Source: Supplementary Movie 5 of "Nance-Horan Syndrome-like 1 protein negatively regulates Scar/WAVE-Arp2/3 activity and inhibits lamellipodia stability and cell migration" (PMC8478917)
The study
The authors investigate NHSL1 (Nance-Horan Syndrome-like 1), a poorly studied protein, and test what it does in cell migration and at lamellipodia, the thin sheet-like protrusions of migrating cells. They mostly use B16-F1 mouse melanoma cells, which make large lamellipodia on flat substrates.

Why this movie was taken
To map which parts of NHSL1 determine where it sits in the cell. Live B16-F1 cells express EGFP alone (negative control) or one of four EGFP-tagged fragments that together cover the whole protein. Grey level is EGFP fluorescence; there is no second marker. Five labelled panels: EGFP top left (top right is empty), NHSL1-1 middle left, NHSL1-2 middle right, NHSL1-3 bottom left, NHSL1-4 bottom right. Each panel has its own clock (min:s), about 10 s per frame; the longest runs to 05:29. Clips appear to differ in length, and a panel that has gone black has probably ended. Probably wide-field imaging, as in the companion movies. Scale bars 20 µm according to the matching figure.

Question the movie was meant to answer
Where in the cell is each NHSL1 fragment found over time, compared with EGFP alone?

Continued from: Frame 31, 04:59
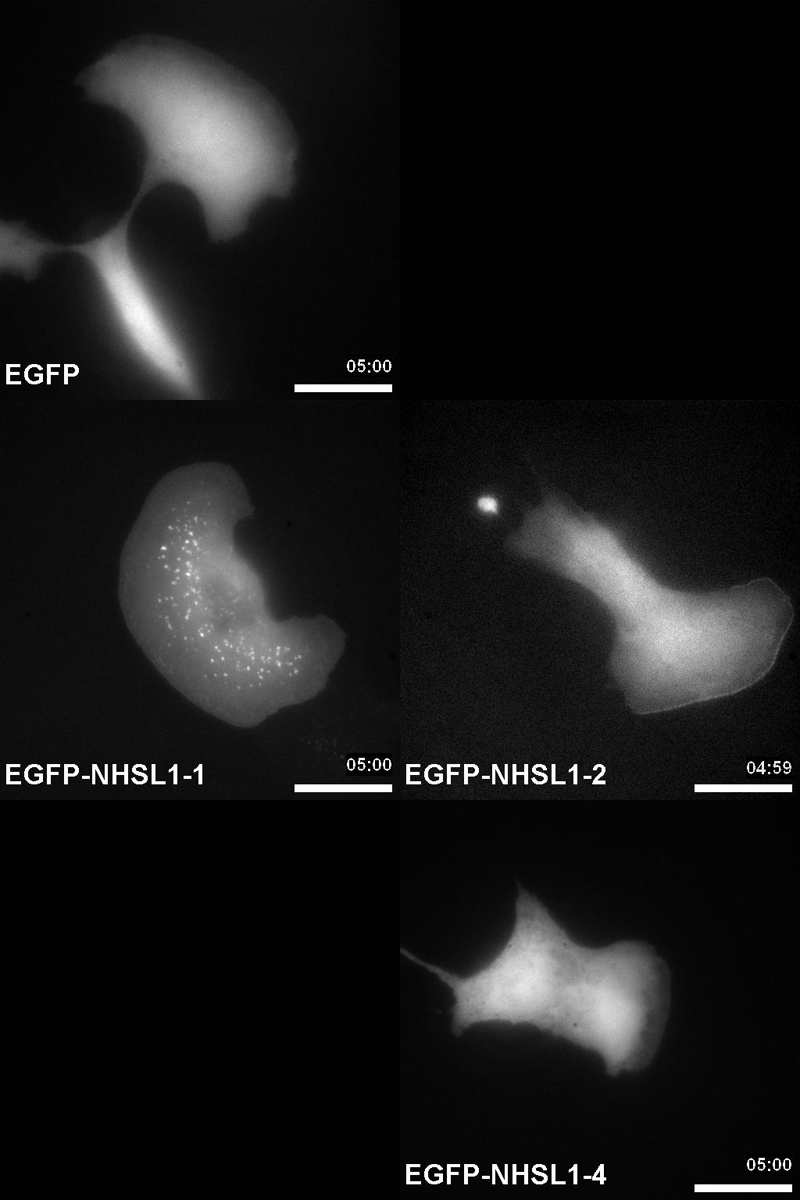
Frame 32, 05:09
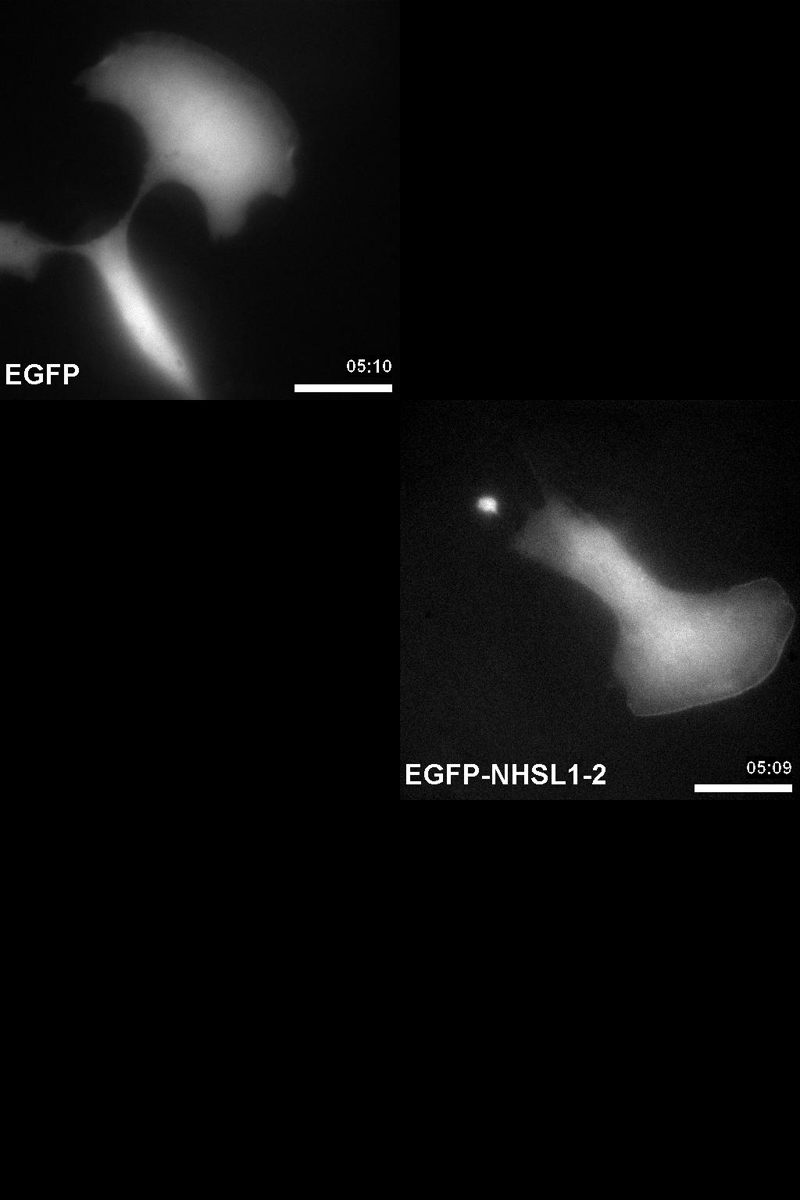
The NHSL1-2 cell keeps shifting toward its winning front. In these 10 s its losing upper lobe draws in by roughly another 1 µm, still ragged and without a visible line, and the fraying flank of the winning lobe withdraws slightly less. The lower and outer front of that lobe creeps out by less than 1 µm but keeps its thin NHSL1-2 line. Retraction is therefore outpacing protrusion here, probably because contraction pulls in weakly attached membrane faster than actin assembly extends the front.

The EGFP cell deepens the notch in its side by a further 1–2 µm and its lower wing narrows by about 1 µm, while its top still creeps out. Its front remains diffuse apart from a small bright streak at the side margin, probably a local fold.

The NHSL1-1 and NHSL1-4 panels have gone black, most likely because their clips ended. When last seen at 05:00, NHSL1-1 was still in interior puncta and NHSL1-4 still diffuse, neither having gained a clear edge line during about five minutes of recording.

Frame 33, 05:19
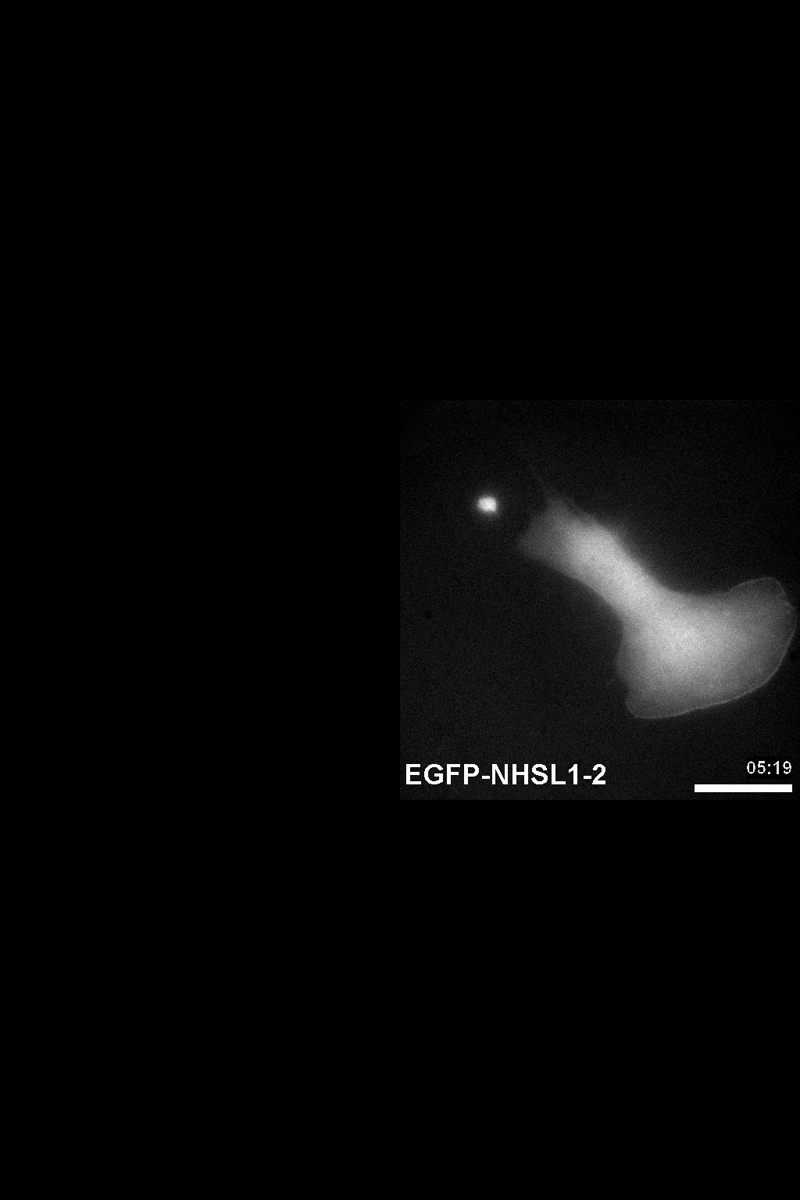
The NHSL1-2 cell continues slowly along the same course, its losing upper lobe drawing in by about 1 µm and the fraying flank of the winning lobe by about half that. The lower front creeps out by roughly 0.5 µm, and NHSL1-2 still forms a thin line there and around the outer margin. The upper lobe remains ragged and unlined, with a faint thread reaching beyond its tip, probably a retraction fibre still held by old adhesions. Such small steps add little by themselves, but the line has not returned to the withdrawing lobe, which fits a preference for membrane where actin assembly is still active.

The EGFP panel has gone black, most likely because its clip ended. EGFP was last seen at 05:10, still diffuse and without a continuous edge line after about five minutes that included both protrusion and retraction. Free EGFP therefore gives no sign that front advance or cell thickness alone would produce the line seen with NHSL1-2.

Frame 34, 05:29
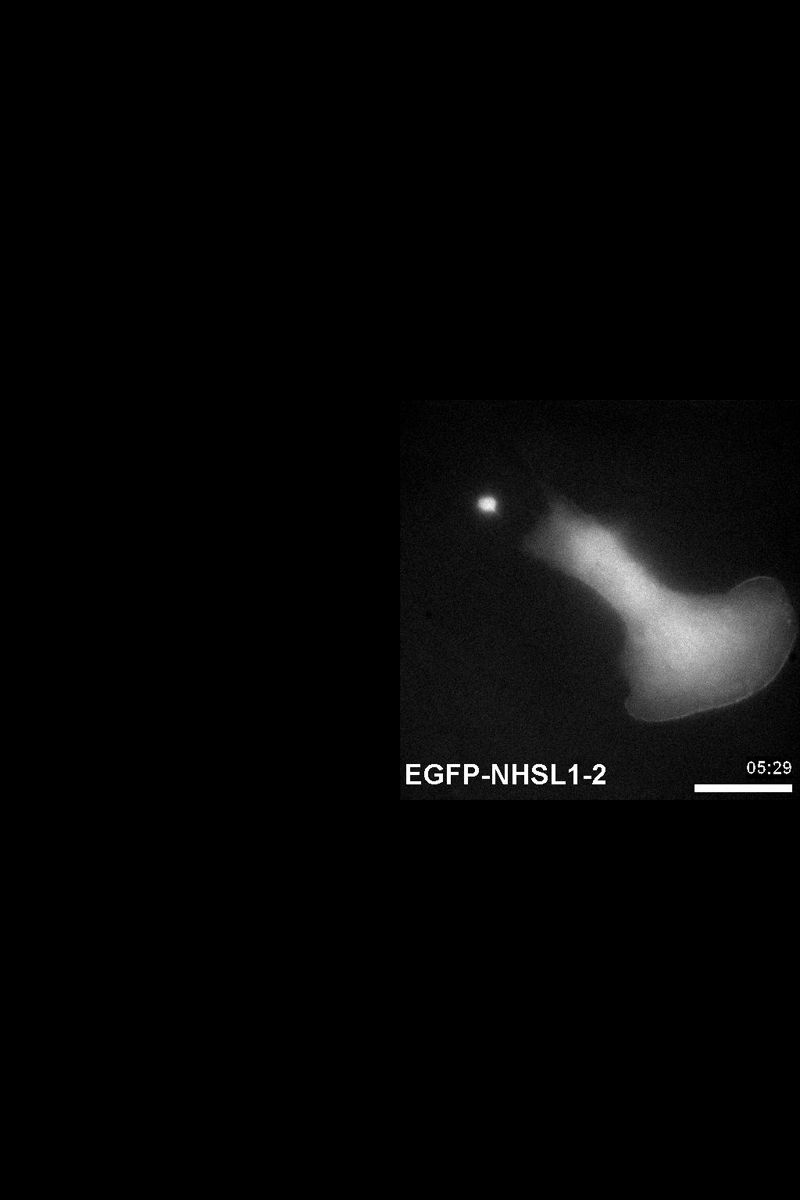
The NHSL1-2 cell ends the movie still moving its material toward the winning front. In this last interval the ragged tip of the losing lobe draws in by about 1 µm and the fraying flank by about as much, while the lower front creeps out roughly 0.5 µm. The winning lobe's upper shoulder rounds from an angular margin into a smooth bulge, probably as actin assembly pushes the membrane out locally. NHSL1-2 lines both the shoulder and the lower front, but no line is visible on the withdrawing tip or flank.

Over the whole movie, NHSL1-2 and NHSL1-3 line protruding edges and fade from margins that stall and withdraw, NHSL1-3 also forms puncta, NHSL1-1 stays in interior puncta, and NHSL1-4 resembles EGFP. Edge targeting therefore probably lies in the two middle fragments. With one main cell shown per construct and no actin or membrane marker, the movie cannot say what they bind; Scar/WAVE or another edge component remains a guess.

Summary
Migrating B16-F1 cells push their fronts out by assembling Arp2/3-branched actin against the membrane and, as known from other work, pull in other regions by actomyosin contraction. The top of the EGFP cell advances about 16 µm by its last frame at 05:10 without a continuous edge line, and from about 04:40 one side of it notches inward, also unlined. NHSL1-4 behaves like EGFP at its advancing front until 05:00. NHSL1-1 stays in interior puncta over the same period, even while its cell draws in a thick rear mass, probably the cell body, by about 20 µm (00:49–02:29). Its front quickens two- to threefold from about 01:30, as the rear comes in. NHSL1-3 lines two opposed fronts, with puncta just behind, until its clip ends at 03:19; the middle of its lower front loses the line as it stalls and then withdraws (02:29–03:19).

NHSL1-2 lines the margins of two lobes from the start. In one lobe the line fades at about 03:59–04:09, as its advance stalls; the margin then turns ragged and withdraws, while the other lobe advances and stays lined to 05:29. NHSL1-2 therefore probably binds something enriched at active fronts, perhaps the actin-assembly machinery, whereas contraction probably withdraws the losing lobe.

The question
NHSL1-2 sits in a thin line at lamellipodial edges over a diffuse pool (00:00, 02:29, 05:09, 05:29). NHSL1-3 sits at edges and in nearby puncta (00:00, 02:29). NHSL1-1 forms interior puncta over a diffuse background, without a clear edge line (00:00, 02:29, 03:29). NHSL1-4 is diffuse like EGFP (00:00–05:00). Edge-targeting information thus probably lies in the two middle fragments. In a companion movie, full-length EGFP-NHSL1 shows both an edge line and interior puncta, whereas mScarlet in the same cell shows no edge line, so the fragments seem to divide up the whole protein's pattern.

The movie answers clearly where each fragment sits in the cells shown, but only partly for the fragments in general. It shows one main cell per construct (a dim neighbour also shows NHSL1-1 puncta), expression levels are unknown, and a faint line could be missed over bright cytoplasm. It does not show what the fragments bind.

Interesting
1. The NHSL1-2 line fades as the losing lobe stalls, about 10–20 s before its edge slips back (03:59–04:19), and NHSL1-3 fades similarly from a stalling margin. In other cells Rac activity is tightly coupled to local protrusion and Rho activation follows during retraction (PMC10724141), so the fragments may follow the same switch. I am fairly sure that the line goes before withdrawal, but not whether it goes before or after actin assembly stops. Faster imaging with actin and Scar/WAVE markers, or local Arp2/3 inhibition, would test it.

2. NHSL1-1 puncta lie around the cell interior, typically about 10 µm from the margin, whereas many NHSL1-3 puncta lie about 3 µm behind the edges at the start. They could be different vesicles or protein clusters. The difference in position is clear here, but their identity is unknown. Endosomal markers, FRAP and tracking at endogenous expression would help.

3. Both cells expressing edge-targeted fragments have two opposed lobes, whereas the others have one dominant front. The fragments might disturb front competition, for instance by competing with endogenous NHSL1 for partners. I have low confidence, since chance could explain two cells, full-length NHSL1 cells in two companion movies each keep one dominant front, and the EGFP cell's margin also begins to split late on. Blinded counts of multi-fronted cells per construct, matched for expression, would test it.

